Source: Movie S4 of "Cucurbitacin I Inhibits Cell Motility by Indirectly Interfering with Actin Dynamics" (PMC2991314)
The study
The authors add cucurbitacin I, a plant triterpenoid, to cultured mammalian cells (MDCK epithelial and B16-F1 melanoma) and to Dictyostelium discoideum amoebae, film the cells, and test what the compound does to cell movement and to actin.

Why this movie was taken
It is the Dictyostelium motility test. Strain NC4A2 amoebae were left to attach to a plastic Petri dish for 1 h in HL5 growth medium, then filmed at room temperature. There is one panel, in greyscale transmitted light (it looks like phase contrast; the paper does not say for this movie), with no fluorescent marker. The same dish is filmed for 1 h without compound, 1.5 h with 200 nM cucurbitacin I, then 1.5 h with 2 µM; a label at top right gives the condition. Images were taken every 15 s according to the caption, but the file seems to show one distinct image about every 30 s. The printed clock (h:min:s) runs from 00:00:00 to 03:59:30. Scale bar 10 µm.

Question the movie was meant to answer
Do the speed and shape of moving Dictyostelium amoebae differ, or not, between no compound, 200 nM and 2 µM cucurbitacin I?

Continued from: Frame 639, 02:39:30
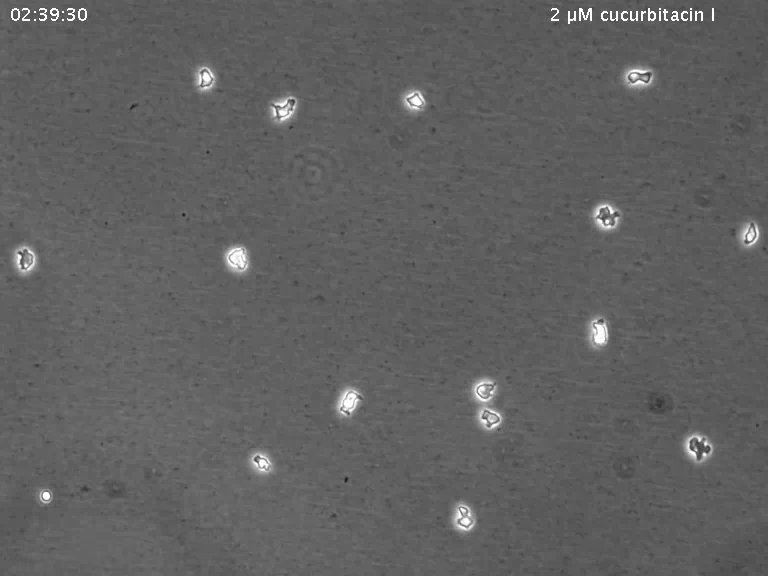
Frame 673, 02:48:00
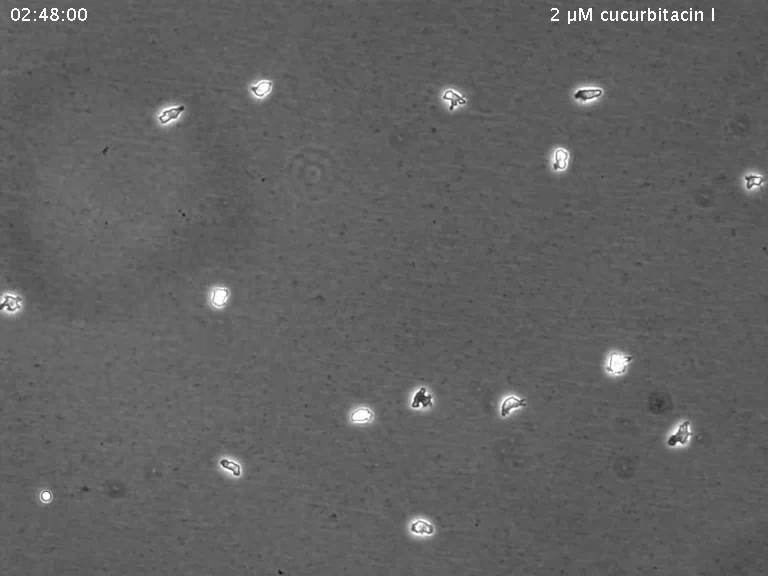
About 18 minutes into 2 µM cucurbitacin I, the amoebae still convert protrusion into travel at rates matching the faster baseline cells. The lower cell of the touching pair flattens as it pulls away at 02:41, then crawls leftward about three and a half diameters by 02:48; the ragged upper-right cell goes about as far. That second cell narrows from 02:41 to 02:44, becomes star-shaped at 02:45, and is smooth and compact by 02:48. Its cortex is therefore still assembling, contracting and relaxing, probably through actin turnover and myosin II.

Spreading can also begin anew at this dose. The upper-centre cell stays compact until 02:45, is flat and dark by 02:46:30, then forks by 02:48. The cell near the bottom edge turns back after its upward run, as expected if a new pseudopod takes over.

The large central cell stays compact and shifts under one diameter, but such lingering predates drug. All 16 cells remain, without visible division, and only the round lower-left cell is fixed. A rapid general actin block looks unlikely; slower action or poor entry remains possible.

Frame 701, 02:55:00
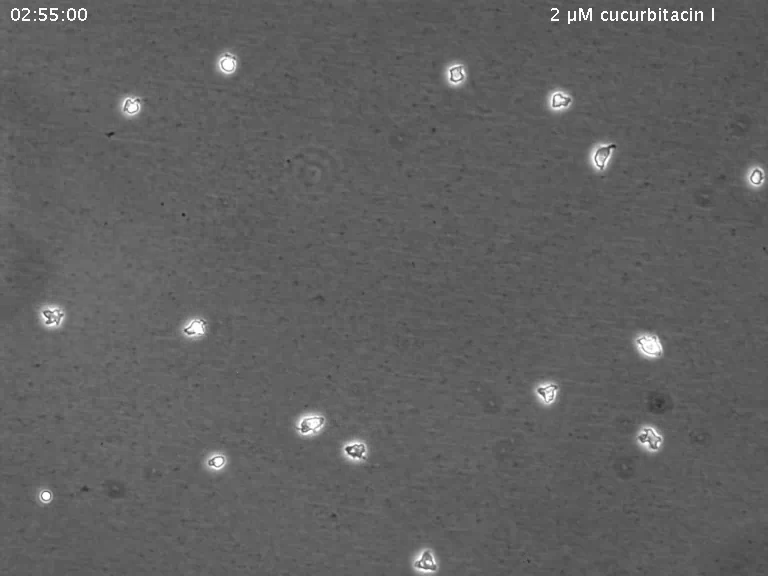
About 25 minutes into 2 µM cucurbitacin I, the amoebae still move persistently without stable spreading. The dark, forked central cell crawls steadily down and leftward about three and a half diameters in seven minutes, alternating between ragged and gathered forms. Most others end one to two diameters away in different directions, as baseline cells often did.

Compaction is again reversible. The smooth, large cell left of it stretches by 02:51:30, with a pointed end leading leftward, and shifts about two diameters; renewed protrusion probably polarised it. Two upper-right cells come close around 02:50, then pass and move apart, so they do not follow each other.

Fewer cells are flat and dark than at 02:48, and some upper ones are rounded, but compact spells like this came and went before drug. All 16 cells remain, without visible division, and only the round lower-left cell is fixed. Continued reshaping and travel weaken the case for delayed actin block, though poor entry is untested.

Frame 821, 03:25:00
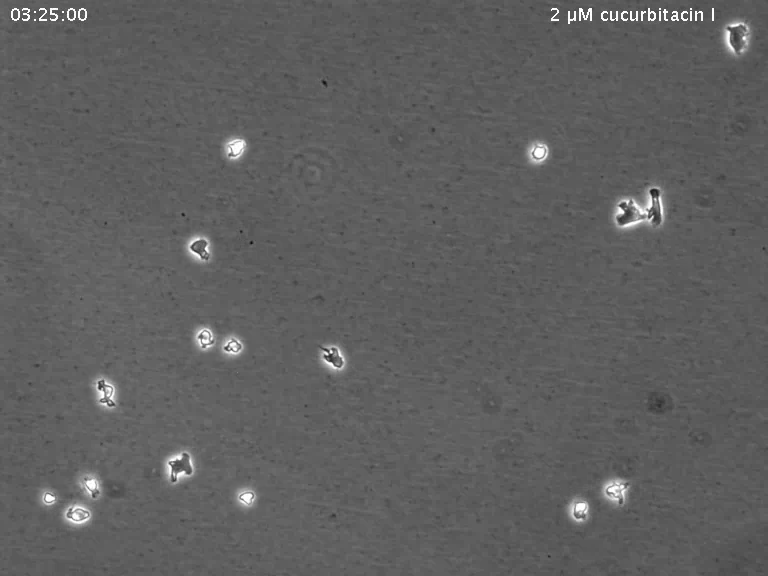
About 55 minutes into 2 µM cucurbitacin I, the amoebae still crawl, and one divides, the first division evident in this film. The large left-hand cell is nearly stationary and compact by 03:05, still putting out small lobes until about 03:12. It then rounds, lengthens by 03:16, has a waist at 03:17 and is two abutting round halves at 03:18. The halves sprout protrusions from 03:20, part by 03:21 to 03:22, and are two similar-sized angular cells at 03:25. The four or five minutes from waist to parting are near the times other work gives for untreated Dictyostelium, about 160 s for furrow closure and 60 s for abscission (PMC5735089). Cleavage and separation there draw on cortical actin, myosin II and traction on the substrate.

Travel persists too. A central cell moves up about four diameters after 03:10, and the large right-hand cell goes about as far, spreading flat, gathering, then spreading against a neighbour. Two small groups touch and separate.

Three cells leave, three enter and one division makes 17. A neighbour crawls up against the small, fixed lower-left cell between 03:11 and 03:19. After it has moved off, the fixed cell is plainly lobed at 03:22–03:25, so it is probably alive and my suggestion that it is nonviable weakens. A delayed general actin block now looks unlikely; poor entry remains untested.

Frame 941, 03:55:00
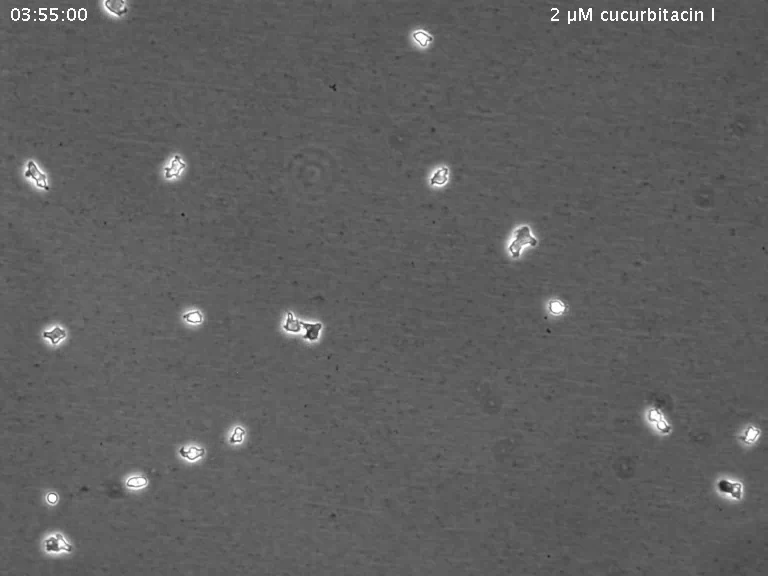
About 85 minutes into 2 µM cucurbitacin I, the amoebae still sustain baseline-like travel, and a second cell is probably dividing. At lower right, a cell that was flat at 03:46:30 rounds up over the next few minutes, lengthens, and by 03:54–03:55 has two lobes joined at a waist. No neighbour came in to touch it, so this is most likely cytokinesis, driven by cortical contraction.

A lower-left cell touches its neighbour at 03:30, frees itself, then crawls steadily upward, ending about 130 µm away by 03:55, probably with one dominant front. Another cell nearer the centre keeps changing between compact and star-shaped forms, loops out and back for little net gain, and now touches a neighbour.

The two daughters of the earlier division are compact at 03:30; one is flat at 03:35, and they end about 100 µm apart. A large right-hand cell is flat until 03:46:30, gathers into a body with two or three rounded lobes at 03:52, and is round at 03:55, perhaps also preparing to divide.

Three cells leave and five enter, giving 19 with the dividing cell counted once. The fixed lower-left cell is round again. Cells average about 5.1 µm/min here, much as over the whole untreated hour. A resistant or absent target, or poor entry, could explain this; the film cannot distinguish them.

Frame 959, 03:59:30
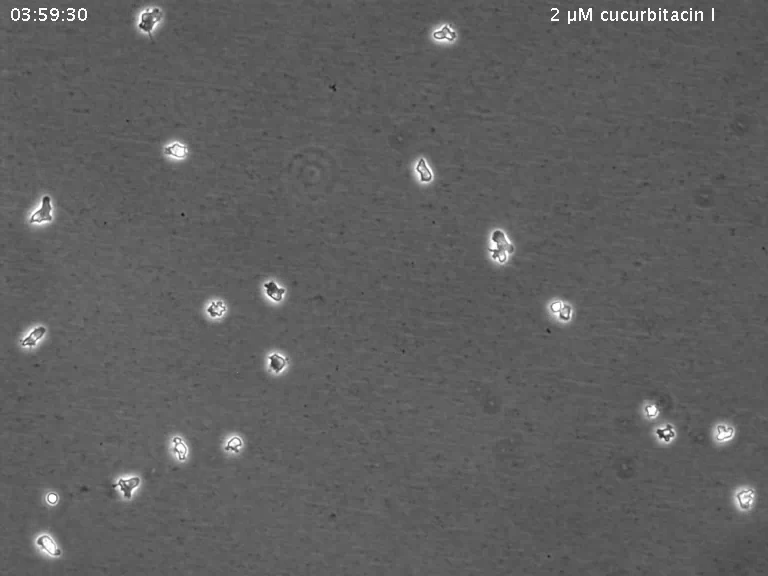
At the end of 90 minutes in 2 µM cucurbitacin I, the amoebae still crawl, spread and round up, and two are dividing. At lower right, the narrow-waisted body that I counted as one cell at 03:55 separates by 03:57:30 into two small, similar-sized cells, which at once extend ragged protrusions. A round, nearly stationary cell right of centre lengthens by 03:57, has a waist at 03:58 and is two abutting lobes by 03:59:30, one of them already spreading; no neighbour came in to touch it. Each passes from waist to separate lobes in only a few minutes. Cortical contraction in the furrow and, in the first, daughter traction therefore probably still work.

The touching central pair separates by 03:58 and ends about three diameters apart. The lower-right edge cell is flat at 03:57 and compact by 03:59, so spreading still reverses within minutes. The small round lower-left cell stays fixed.

Crawling averages about 4.7 µm/min in these last minutes, within the 3.6 to 5.8 seen before drug, so no large slowdown has appeared. An insensitive target and poor entry remain indistinguishable.

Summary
Vegetative Dictyostelium crawl by repeatedly extending and withdrawing pseudopods. In other work, SCAR/WAVE-driven actin assembly pushes the front (PMC5800805) and myosin II helps retract the rear. In the untreated hour (00:00:00–00:59:30), the amoebae wandered without a shared direction, switching between lingering and travelling, and between flat, lobed and compact forms within minutes. They sped up as they settled, from about 3.5 to 5.7 µm/min, and met and parted without forming streams.

At 200 nM cucurbitacin I (from 01:00:00), this continued: one cell travelled about five diameters in 12.5 minutes by 01:36:30, and another about six in 15 minutes by 01:51:30. At 2 µM (from 02:30:00), cells still turned, spread and gathered, and one ended about 130 µm away after 25 minutes at 03:55:00. One cell divided at 03:17–03:21, another at 03:54–03:57:30, and a third was dividing at 03:59:30. One small lower-left cell crept about 30 µm before stopping by 01:36:30. It then stayed almost fixed, apart from a small shift and brief lobing after a neighbour touched it (03:11–03:25).

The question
Neither dose slowed the cells. Tracked across 30-s images, cells averaged about 5.0 µm/min without compound (5.6 in its second half), 6.1 at 200 nM and 5.1 at 2 µM, while the fixed cell scored about 0.15. The slightly higher 200 nM value cannot be credited to the drug, because speed was already rising before it was added. Jumps at 01:00:00 and 02:30:00 reflect uncounted pauses and are no response. Flattened cells were about 9% of sightings without compound and at 200 nM, and 13% at 2 µM, but that rise comes largely from a few large cells.

The movie therefore answers clearly that no arrest, collapse or large slowdown occurs. It answers only partly whether small differences exist, since about 16–22 cells were in view, some entered or left, and dose follows time in a single dish. It also cannot say why: a resistant or absent target, poor entry, export, breakdown or quenching all remain possible. Cucurbitacins bond to protein thiols (PMC3751690), so capture by medium components is conceivable. No known actin inhibitor is included for comparison.

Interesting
Three cells divide late in 2 µM, with elongation, a waist and separating or abutting daughters visible. Waist to parting takes about four minutes, near published furrow and abscission times (PMC5735089), so cleavage tolerates the compound. I am confident of the divisions. None was evident in the first 195 minutes, but three events are too few to read as a drug effect. Nuclear and myosin II markers in parallel dishes, with and without drug, would show whether division rate changes.

Compact cells can still travel: at 200 nM one moved about two diameters between 01:55 and 02:04, and another about four by 02:21:30. Broad flattening may therefore be unnecessary, with small pseudopods or blebs sufficient; Dictyostelium uses both (PMC5800805). I am confident of the movement, unsure of the mechanism. Interference reflection microscopy with an F-actin reporter could distinguish these.

Vigorous reshaping often yields little travel, perhaps because pseudopods compete. The two-armed cell at 01:16 stalls, then moves off once one arm withdraws and the other leads (01:17–01:19); the upper-right cell at 02:12–02:21:30 never settles on a front. The pattern is fairly clear, the cause a guess. Tracking SCAR/WAVE at each protrusion, then altering adhesion or myosin II, would separate competition from weak traction.

